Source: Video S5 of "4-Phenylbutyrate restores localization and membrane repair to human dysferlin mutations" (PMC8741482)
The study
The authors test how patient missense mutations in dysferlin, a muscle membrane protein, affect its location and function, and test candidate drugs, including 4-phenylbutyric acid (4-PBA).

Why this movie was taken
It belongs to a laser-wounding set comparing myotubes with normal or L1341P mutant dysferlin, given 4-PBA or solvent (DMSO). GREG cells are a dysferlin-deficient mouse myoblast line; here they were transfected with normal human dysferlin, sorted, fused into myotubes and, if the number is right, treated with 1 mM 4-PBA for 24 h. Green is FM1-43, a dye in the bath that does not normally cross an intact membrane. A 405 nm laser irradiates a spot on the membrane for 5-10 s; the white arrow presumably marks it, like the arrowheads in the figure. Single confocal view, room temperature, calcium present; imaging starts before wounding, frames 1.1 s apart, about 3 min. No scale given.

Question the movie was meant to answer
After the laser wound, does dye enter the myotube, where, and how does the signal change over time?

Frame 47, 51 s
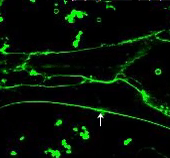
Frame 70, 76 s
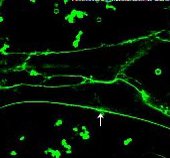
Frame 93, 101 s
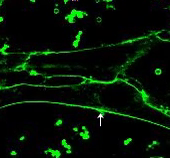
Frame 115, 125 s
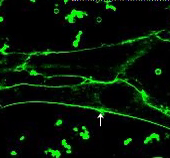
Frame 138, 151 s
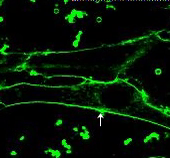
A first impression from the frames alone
Both ends of the probable nucleus label before a strip that lies nearer the wound. Seen: after the first strand inward of the arrow (about 64-76 s), a patch appears at the opposite end of the oval, by the junctional clump (about 92-107 s). The strip between the oval and the free edge becomes clearly speckled only later, mostly after about 150 s. Label order therefore does not follow straight-line distance from the wound. Established: membrane organelles (ER, and Golgi in myotubes) are often concentrated around nuclei, and FM1-43 fluoresces only where it finds lipid. Inference: dye may be reporting organelle density at the nuclear poles, travelling through connected nuclear envelope/ER, or entering the far pole from a second source at the junction. A simple front spreading from one hole would not by itself give this order.

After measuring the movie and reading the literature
Wound dye mostly fills nearby areas first
Dye entering one laser-wounded muscle cell seemed to mark both ends of the nucleus before a strip nearer the wound, but measurement shows the near part of that strip lights first, and the small leftover delay in its far part is not clearly more than chance.

This concerns one wounded myotube; none of five other movies offers the same geometry with a measurable strip. The tests that would settle the cause (organelle markers, bleaching the near pole, 3D stacks) cannot be run on a single-plane movie.

A laser hole lets FM1-43 in, and the dye lights where it meets membrane. The first reader saw both ends of the probable nucleus label before a strip nearer the wound. The two end patches are real: they gain 10 grey levels by 66 s (near) and 89 s (far). Blur or drift of the adjacent bright clump predicts only 1-2 of the 11-18 levels gained at the far end.

The strip is not late as a whole. Beside the arrow it gains 10 levels at 36 s, then 77, 105 and 183 s moving away. The first part is contaminated by edge blur. Without it, strip and far pole do not differ: -7 s [-22, 20] at +10 grey and -3 s [-22, 9] at half-final. The distal part, x121-130, still trails the far pole although it lies nearer the wound, by 15 s [-2, 30] or 7 s [-4, 17]; neither interval excludes zero. My earlier single-pixel test gave a firmer lag, but neighbouring pixels are not independent.

Round the nucleus, onset rises with distance from the arrow (rho 0.74). Threshold onset follows final brightness more closely (rho -0.80), as expected if dim places start below black. Final brightness also depends on dye supply, so this supports membrane density without proving it.

Other cells agree only in part. Early onset rises with distance in four of four measured (rho 0.61-0.78), but half-time does so in two of four: this cell and mmc2. In mmc7 and mmc8 it does not, and in mmc8 a compact far-side spot peaks at 81 s and fades. In the main cell itself an upper sector is early, and left cytoplasm late, for their distance.

I favour one hole, spread round the nucleus, and uneven membrane under a clipped display, at about 65%. A junction-side feed remains possible: the far patch rises first nearest the junction, though drift and dim oval-edge pixels weaken that. A nuclear-envelope route is untested.

The paper shows this cell in Figure 4A and plots one region beside the wound; S8-S10 show other cells or mean curves. That FM1-43 brightens on internal membranes after wounding is known. Little new remains.

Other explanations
1. Feed along the junction-side membrane, or a second entry: about 15%. For: within the far patch, pixels nearer the junction reach +10 first (77 s at x137-139, 84 s at x134-136, 128 s at x129-132); the upper membrane side is early. Against: clump and its outer side do not rise. The gradient is weak evidence: the outermost pixels carry the most drift, the innermost are dimmest and lie on the oval's edge (50% boundary x132-133).
2. Out-of-plane path over or under the nucleus: cannot be separated from the best explanation in one plane.
3. Nuclear envelope/ER conduit: about 7%. For: far pole slightly early. Against, weakly: no labelled rim seen travelling round the oval, and oval-edge pixels rise late, but dimness alone could cause that. Untested.
4. Clump blur or drift as the whole far patch: under 5%; predicts about 10-13% of the rise through 110 s.
5. Edge blur making the strip look early: real for x104-111, about 0 for x112-130.
6. Chance plus display cut-off for the x121-130 lag: plausible; intervals include zero.

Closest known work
Nearest: PMC4942495 (opened, passages): FM1-43 is fluorescent in membranes but not water, and enters through a laser lesion and partitions inside. Same dye behaviour; other cell types, whole-signal kinetics. What is left as new is only regional timing round one nucleus, which is not resolved here.
PMC7432481 (opened, passages): laser-wounded myoblasts, dye brightens on internal membrane; no perinuclear timing in the passages read.
PMC8741482 (source, opened): same cell, one ROI, no spatial order.
PMC6538584 (abstract only): FM1-43 vesicle traffic toward ER and nucleus in hair cells, by endocytosis rather than a wound.

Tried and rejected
First edge finder jumped to debris and the arrow; its strip values were replaced.
Single-pixel bootstrap overstated certainty; replaced by block bootstrap.
First nuclear masks had a spur (main) and a cytoplasmic appendage (mmc2), and mmc7's late mask placed sectors inside the earlier, larger dark area (453 px at frame 40, 153 px at frame 170). Redone with cleaned or union masks. This removed mmc7's apparent late nearest sector, but some of its remaining sectors hardly rise (final change -3 to +8), so mmc7 is weak either way.
No repeated frames; bath flat and unwounded ribbon +2; drift 0.2 px or less outside the clump.
mmc4 opened and viewed: label already present before wounding and no clear nucleus by the arrow; not measured.
The mmc8 spot could be a moving body or focus; not pursued.

